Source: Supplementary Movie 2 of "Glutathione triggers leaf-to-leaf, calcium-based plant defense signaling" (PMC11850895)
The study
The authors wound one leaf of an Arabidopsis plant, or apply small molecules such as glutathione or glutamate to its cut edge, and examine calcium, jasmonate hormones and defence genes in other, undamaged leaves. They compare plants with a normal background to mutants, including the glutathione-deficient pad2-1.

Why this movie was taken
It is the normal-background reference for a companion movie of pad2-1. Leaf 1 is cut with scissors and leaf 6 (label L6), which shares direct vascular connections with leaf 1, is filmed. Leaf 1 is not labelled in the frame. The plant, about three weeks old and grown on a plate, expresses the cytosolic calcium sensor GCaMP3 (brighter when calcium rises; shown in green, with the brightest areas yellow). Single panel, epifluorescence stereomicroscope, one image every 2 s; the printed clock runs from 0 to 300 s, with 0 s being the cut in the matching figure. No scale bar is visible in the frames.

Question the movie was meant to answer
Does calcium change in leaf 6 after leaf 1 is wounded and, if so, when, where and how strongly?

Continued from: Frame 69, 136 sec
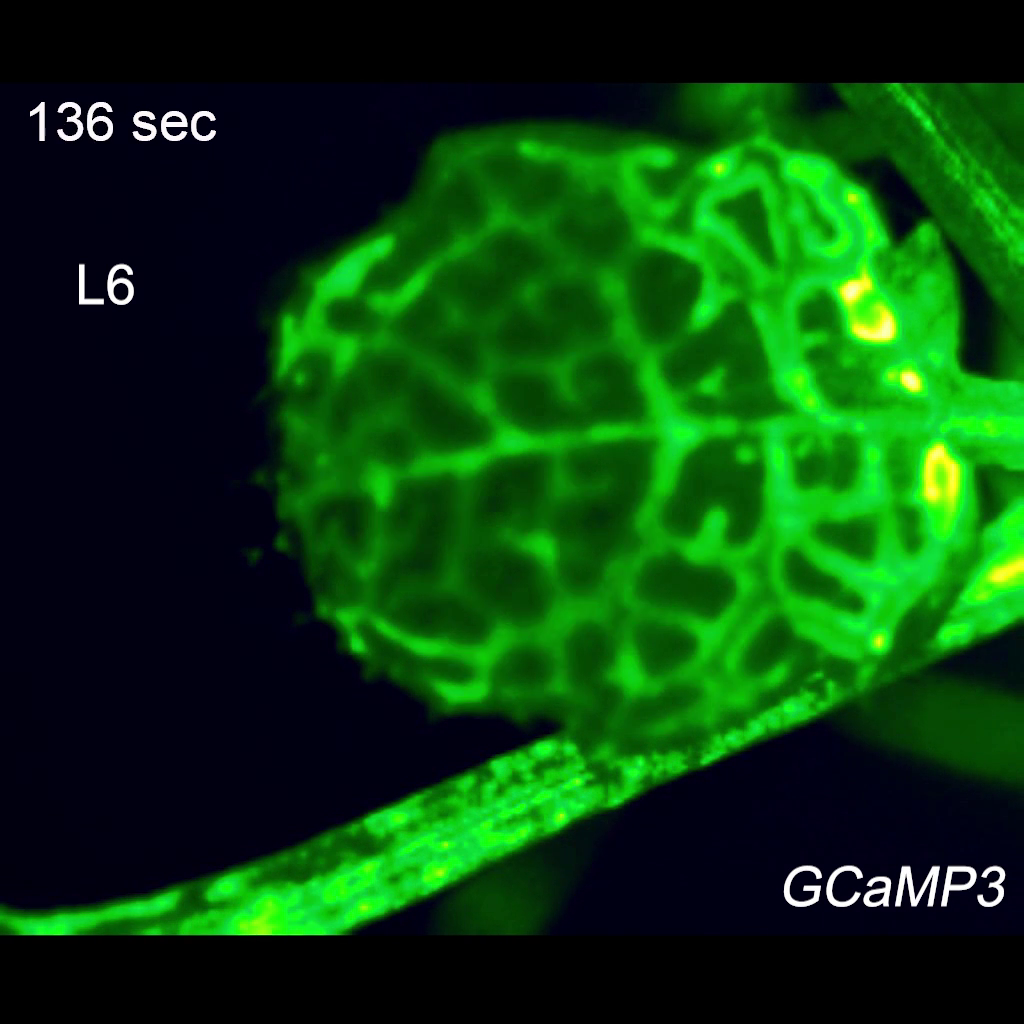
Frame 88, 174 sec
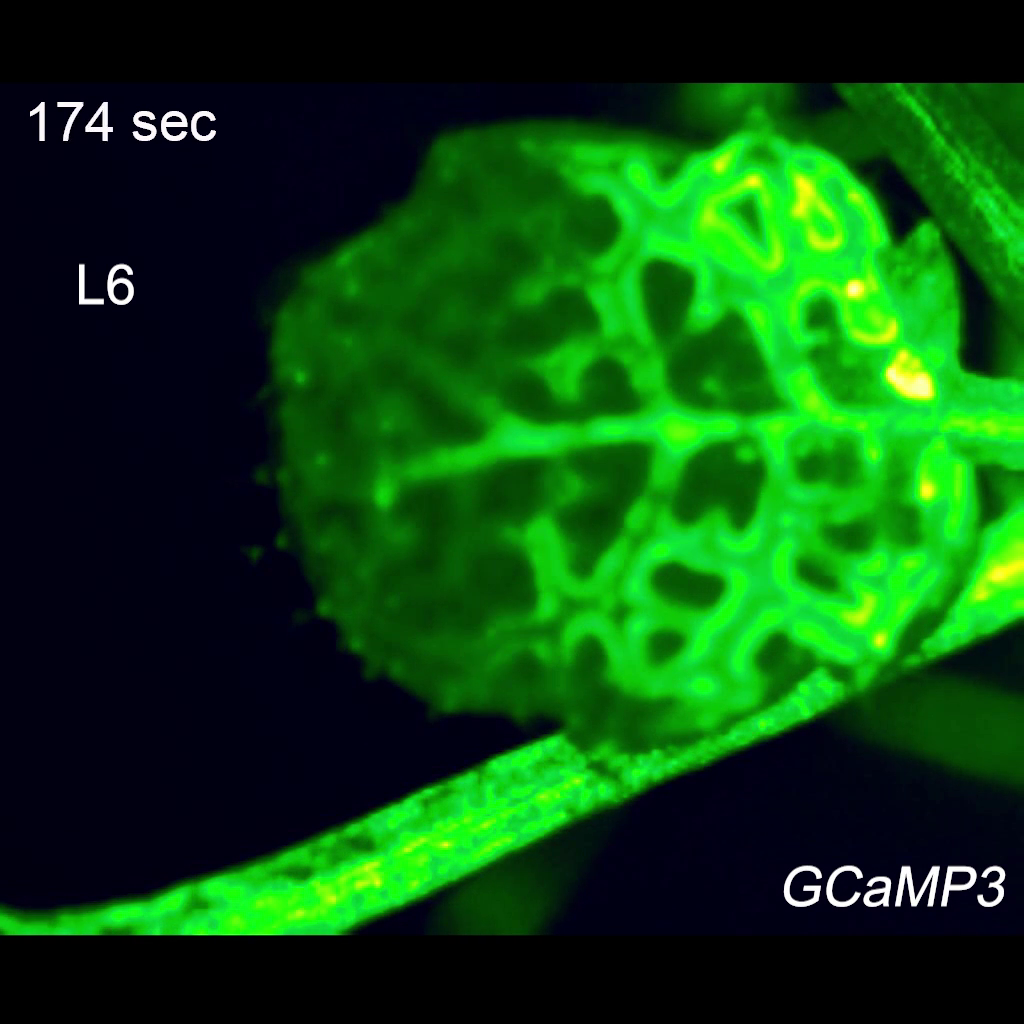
Leaf 6 now splits into two calcium states: the distal half returns close to rest, while the proximal half enters a second, slower rise. Tip and marginal veins lose most of their GCaMP3 signal by about 148-156 s, so clearance there outpaces entry. From about 148 s the basal flanking bands strengthen, and similar bands then appear progressively toward mid-blade, reaching roughly halfway by 174 s. The mid-blade and distal midrib, which had fallen, rises again, while the basal midrib continues its steady climb. In this half the fading seen by 136 s was therefore only the end of a first phase.

The mid-blade side veins show the sequence best: their cores dim first, then both flanks light up from about 150-160 s and push into the areoles. This strengthens the case for recruitment of bundle-sheath or neighbouring mesophyll cells. In other Arabidopsis work, a slow wave likewise leaves the veins after the fast vascular one, and an apoplastic glutamate front coincides with its calcium peak (PMC9586480). The slow advance here may have the same cause, or may be a cell-to-cell relay; the movie cannot distinguish them. Areole centres remain dim. Calcium in the underlying petiole also climbs and becomes more continuous.

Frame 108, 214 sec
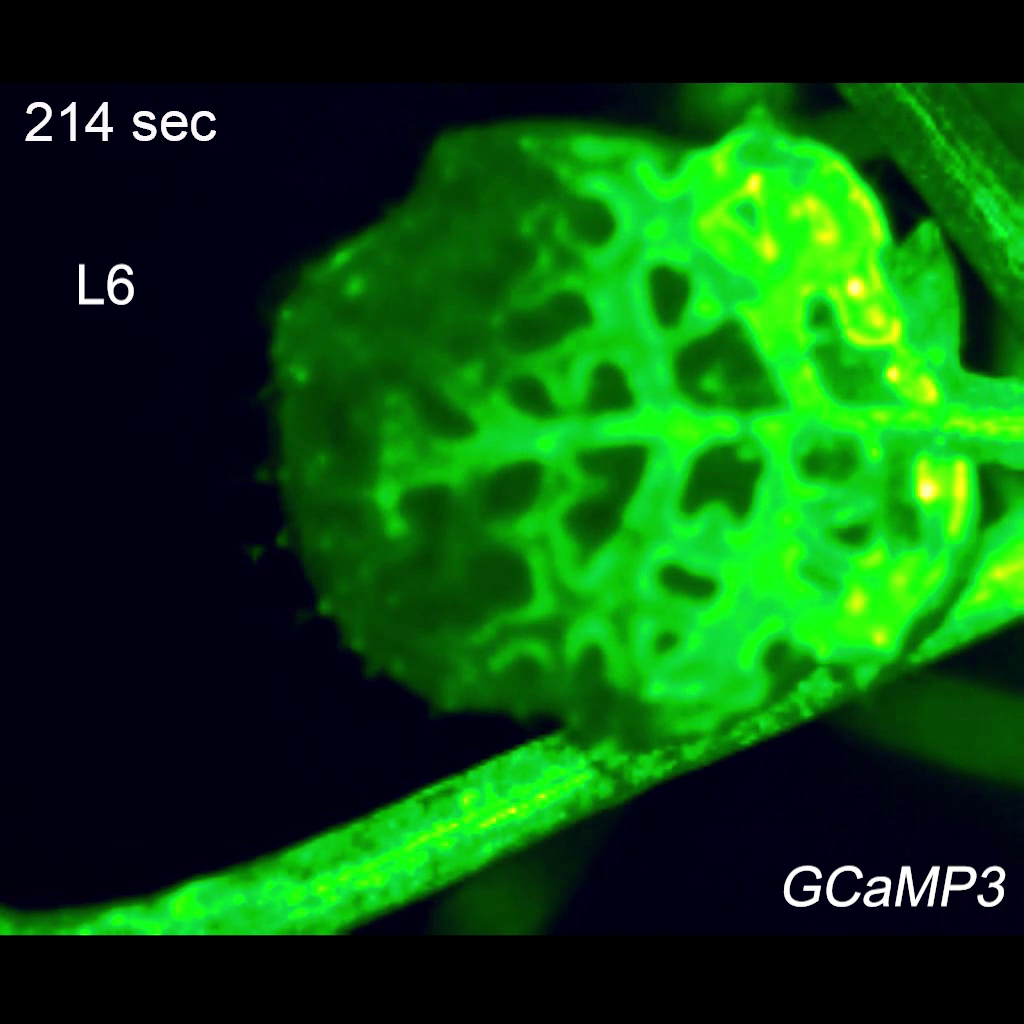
Leaf 6 keeps extending its second calcium phase, which spreads outward from the veins and on toward the tip. In the basal half, paired flanking bands thicken and merge, and several small areoles shrink or fill, fastest before about 190 s and more slowly afterward. Mesophyll beside the veins is therefore probably being recruited, though glow may enlarge the bands. Larger areoles keep dim centres. Basal vein cores also become less distinct from their flanks, through renewed influx or overlying signal. A step in brightness at 200 s affects every organ alike, so it is illumination and not a calcium surge.

More distally, the midrib broadens and short branches near its end reappear gradually, but most of the tip and margin stays near rest. This advance is far slower than the first vein wave, and it slows with time, which fits local relay or an apoplastic cue such as glutamate spreading from the veins better than a fast pressure or electrical change, without proving either.

Recovery overlaps with spread: a very bright patch beside the petiole junction shrinks, and the underlying petiole dims in its flank cells while a thin central strand persists.

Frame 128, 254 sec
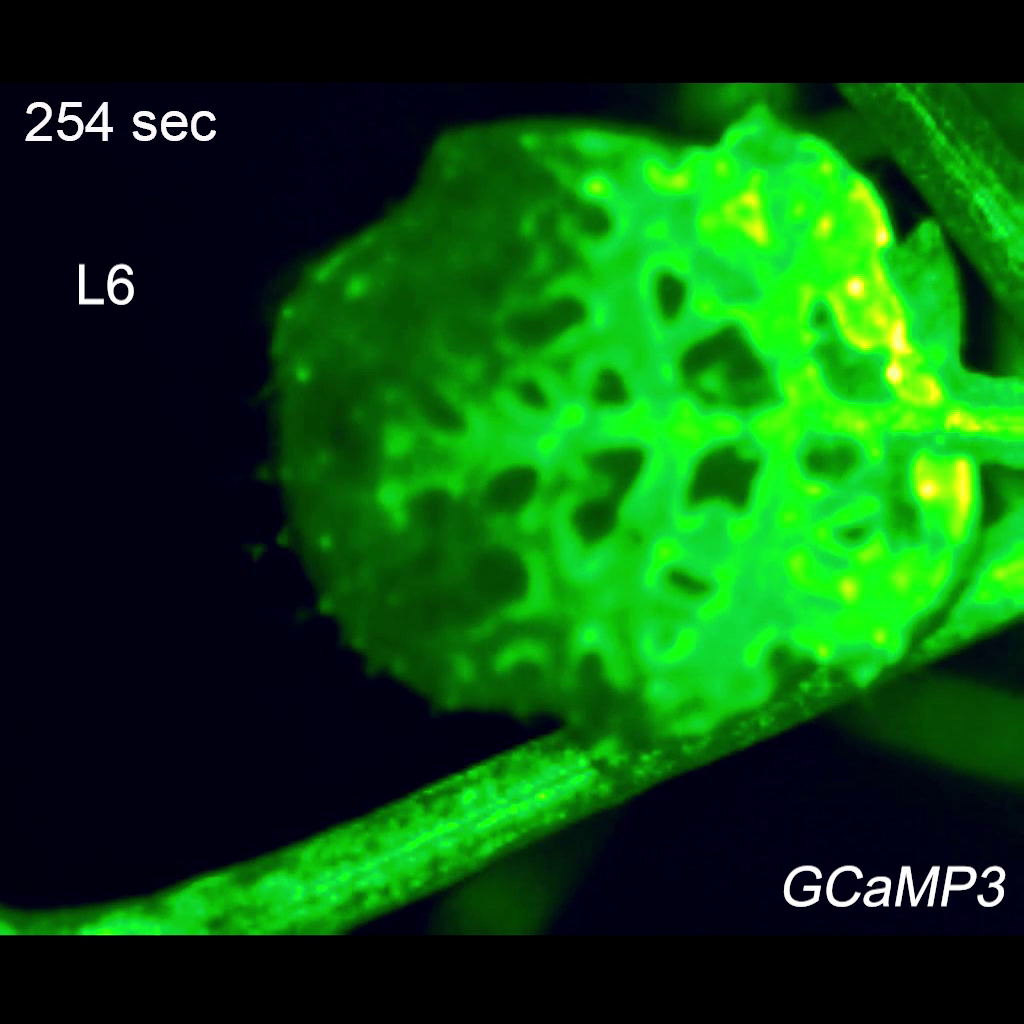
Leaf 6 is now filling in the tissue between its veins more than extending the second calcium phase toward the tip. In mid-blade, flanking bands creep inward over tens of seconds: a small areole near the margin largely fills by about 240 s, an elongated one narrows, and areoles beside the midrib shrink or become constricted. This gradual closing strengthens the case for mesophyll recruitment by local relay or a spreading apoplastic cue.

The distal limit barely moves: calcium at the very end of the midrib falls slightly while the tissue beside it rises only a little, and the tip stays near rest. The cue may be weakening with distance, or distal cells may be refractory after the first wave; the movie cannot separate these. The largest areoles shrink but keep dim centres, so recruitment is still incomplete.

At the blade base, calcium moves outward rather than simply recovering: interior patches that were among the brightest decline, while the basal margin on one side and leaf 6's petiole rise. Influx there is probably renewed or sustained as the interior clears. The underlying petiole's central strand, persistent at 214 s, now dims too, so clearance probably exceeds influx there.

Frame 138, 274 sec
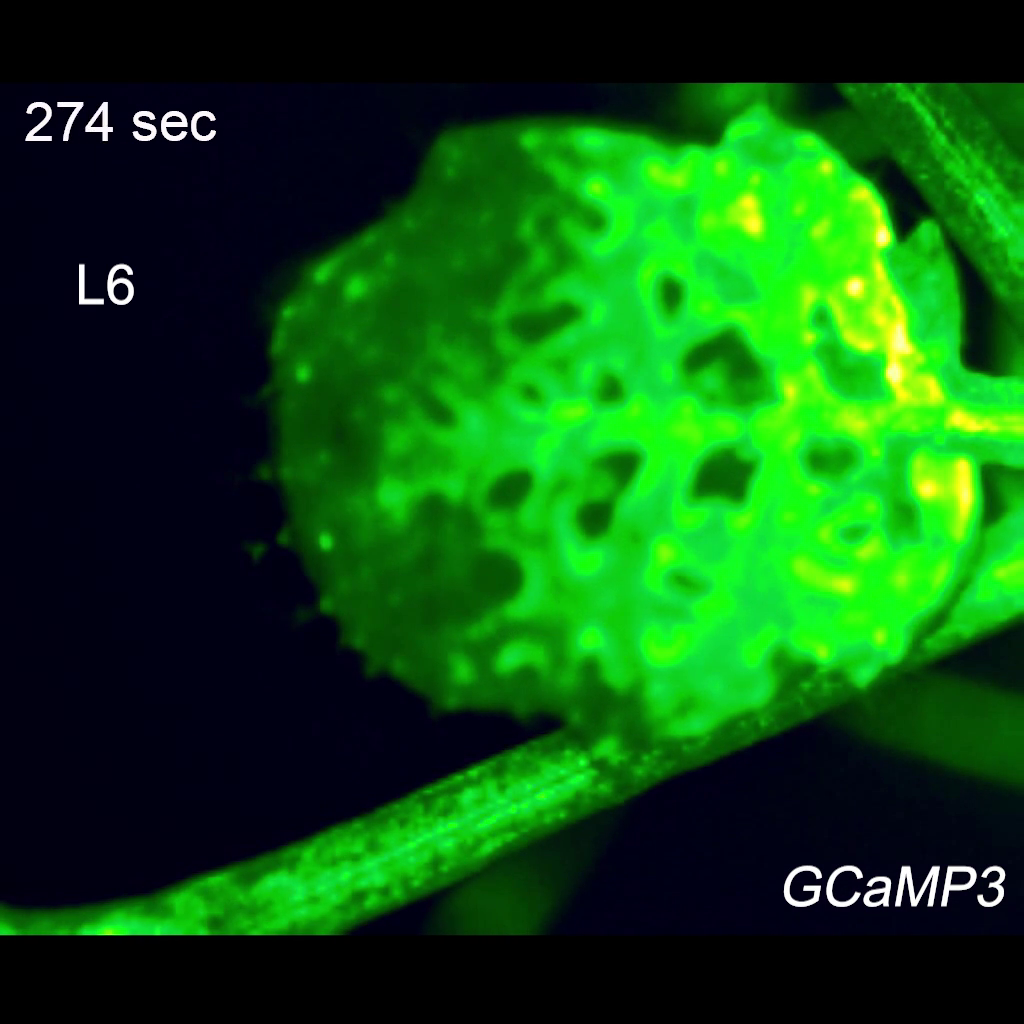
Leaf 6 is still recruiting tissue between its veins about 235 s after the probable cut, but slowly and almost entirely inside territory already active. Two small mid-blade areoles beside the midrib shrink from all sides, with one nearly filled by 274 s. A larger one across the midrib is pinched almost in two, and the narrow areole toward the margin fades into its surroundings. The largest areoles also shrink, but proportionally less, and keep dim centres. Closure from the edges, with small areoles filling first, fits a cue or cell-to-cell relay entering mesophyll from the surrounding veins, so distance from a vein probably helps set when a cell responds.

The distal limit hardly advances and the tip stays near rest. At the base, the interior decline noted at 254 s is not uniform: one high-calcium ring fills in, a nearby patch strengthens, the basal margin continues to rise and the leaf's petiole brightens by nearly a tenth, suggesting renewed or sustained influx. The underlying petiole dims further, consistent with continued clearance.

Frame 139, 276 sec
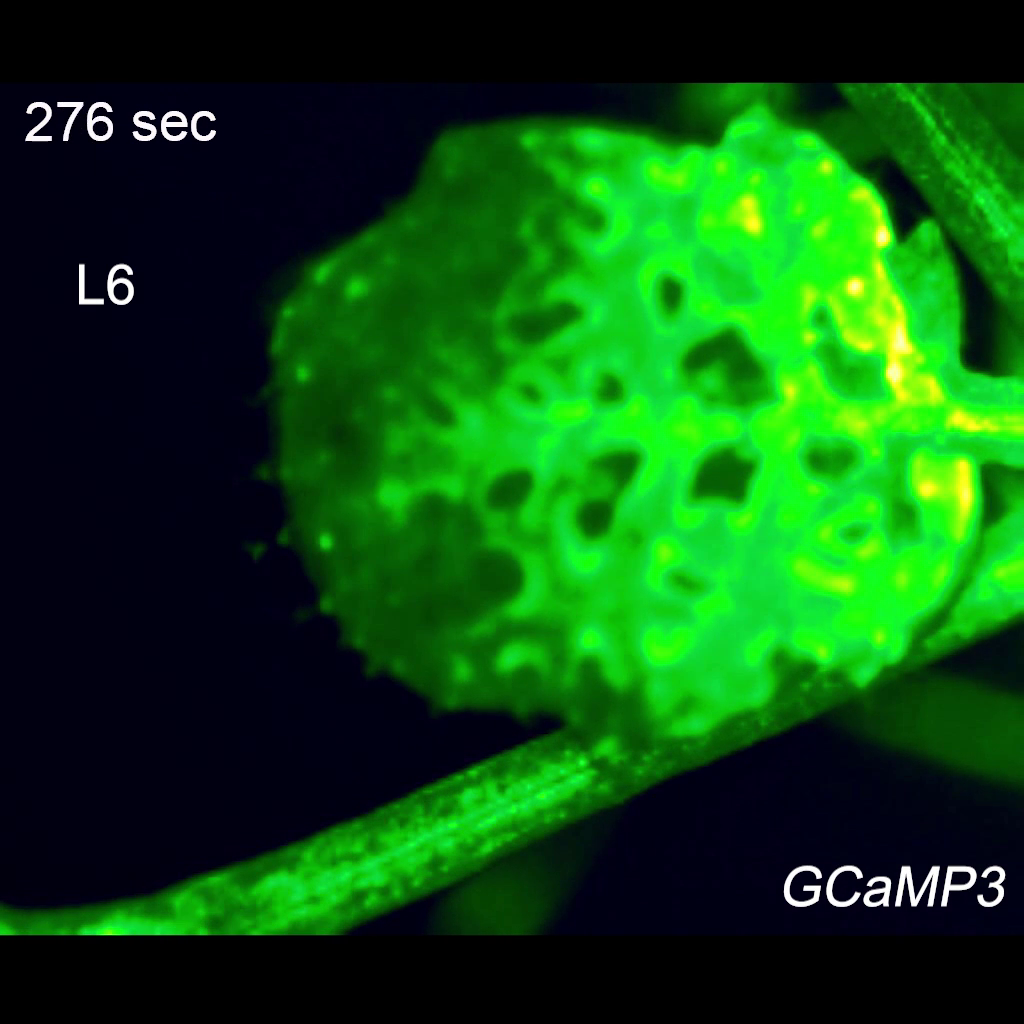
Leaf 6 does not visibly change its calcium pattern over these 2 s. The areoles beside the midrib keep their outlines, the pinched one still has its two dim lobes, the boundary with the resting tip holds its place, and the basal patches and underlying petiole keep their pattern. All tissue dims together by about 5%, including the resting tip and neighbouring organs that took no part in the response, so this is illumination and not calcium being cleared.

This stillness helps separate the two phases by speed. During the first wave, around 94-98 s, vein segments lit up and joined within 2 s, whereas recruitment of the tissue between veins shows no measurable step in the same time. The proximal half is therefore holding raised calcium, with influx and clearance probably close to balance, while any further spread is slow. That remains compatible with local relay or a slowly spreading apoplastic cue, but this interval cannot distinguish them.

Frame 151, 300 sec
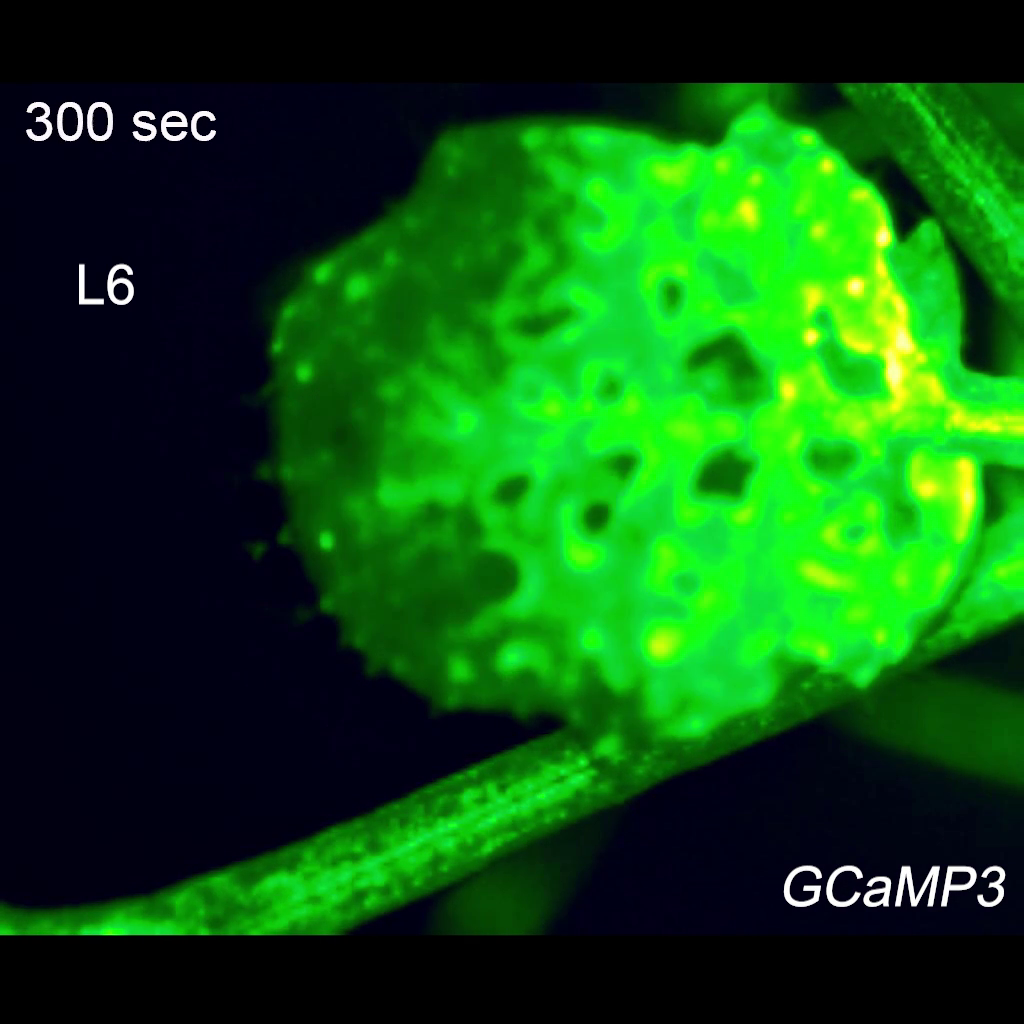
Leaf 6 is again extending its second calcium phase toward the tip, mainly along and beside the distal midrib. GCaMP3 brightens in short branches near the midrib's end, a nearby side-vein segment becomes continuous, and the tissue between them rises from near rest, by about a fifth compared with equally lit images near 274 s. After holding nearly still for tens of seconds, the distal limit therefore advances slowly and unevenly. Because these cells lie in territory the first wave crossed, a lasting refractory state is less likely there; the outer tip and margin still stay near rest.

Behind this edge, recruitment between veins continues. One small areole beside the midrib fills, its neighbour almost does, and the pinched areole separates into two dim islands, while the largest keep dim centres. Near the base one bright patch shrinks as another, toward the margin, strengthens, so influx and clearance differ locally. Leaf 6's petiole keeps brightening.

About 260 s after the probable cut, calcium remains high across the proximal half. The movie therefore ends before recovery, so the response's total duration is unknown.

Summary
Leaf 6 receives a wound cue through vascular connections and turns it into calcium rises in its own cells. It was quiet until an outside force moved the shoot at about 40 s, probably the cutting of leaf 1. By 44 s it had settled in a new position, with no wave visible.

GCaMP3 rose in the petiole and blade base from about 66 s, along the midrib by 84 s, and through the side veins at 86-98 s. It reached tip and margin veins by about 110 s. Side veins peaked at about 106-110 s in the basal half and mid-blade and 116-120 s toward the tip.

The distal half then largely cleared its calcium. From about 148 s the proximal half entered a slower phase: flanks of veins brightened, then tissue between them, probably bundle sheath and mesophyll. This phase was still advancing at 300 s. Glutamate or glutathione carried in the vasculature and opening GLR channels, with electrical or pressure changes, is a plausible driver from other work (PMC9586480, PMC12411437), but was not tested here.

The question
Yes: calcium rises strongly in undamaged leaf 6, first along veins broadly from base to tip (66-110 s), then across the proximal half (148-300 s). The contrast between 44 and 98 s shows the vein response; 254 and 300 s show the second, with the tip near rest.

The movie answers "whether" and "where" clearly for this plant, but "when" only partly. Onset is about 25-30 s after the probable cut at 40 s, or 66 s if the cut was at 0 s. Two other films of cut plants from the study show a similar brief disturbance at about 30-36 s before their vein waves, which favours the later cut. Strength is partly answered: the rise is large, but saturation, the display scale and illumination steps of about 5-7% after 190 s prevent measurement. One plant without an unwounded control cannot exclude a handling contribution or show the role of glutathione. The companion *pad2-1* film shows a vein wave, but the blade then fades and only midrib and petiole stay high; that is one plant against one.

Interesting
1. The second phase is slower and stays mainly proximal, although the first wave crossed the whole vein network. In another wounded plant of the study it covers nearly the whole blade by 300 s, so its reach varies. In other work a slow wave also leaves the veins after the vascular one, coinciding with apoplastic glutamate (PMC9586480). I am confident of the pattern, not the cause. Imaging calcium alongside an apoplastic glutamate sensor and surface potential, in normal, *pad2-1* and *glr3.3 glr3.6* plants, could separate one cue from two.

2. Tissue between veins fills from its edges. Small areoles fill completely, while the largest shrink but keep dim centres to the end. Distance from a vein may set when mesophyll responds. I am moderately sure, because glow can enlarge bright bands. Confocal imaging with sensors restricted to bundle sheath or mesophyll, and timing plotted against vein distance, would test this.

3. Patches near the tip and margin dimmed by about a fifth before the 40 s disturbance while neighbouring spots persisted. They may be local calcium transients from handling or spontaneous activity. Another wounded plant of the study also shows tip patches that come and go before its vein wave, so I have moderate confidence that they are calcium, but not in their trigger. Longer recordings of untouched plants, with a calcium-insensitive reference protein, would distinguish calcium from focus or expression.

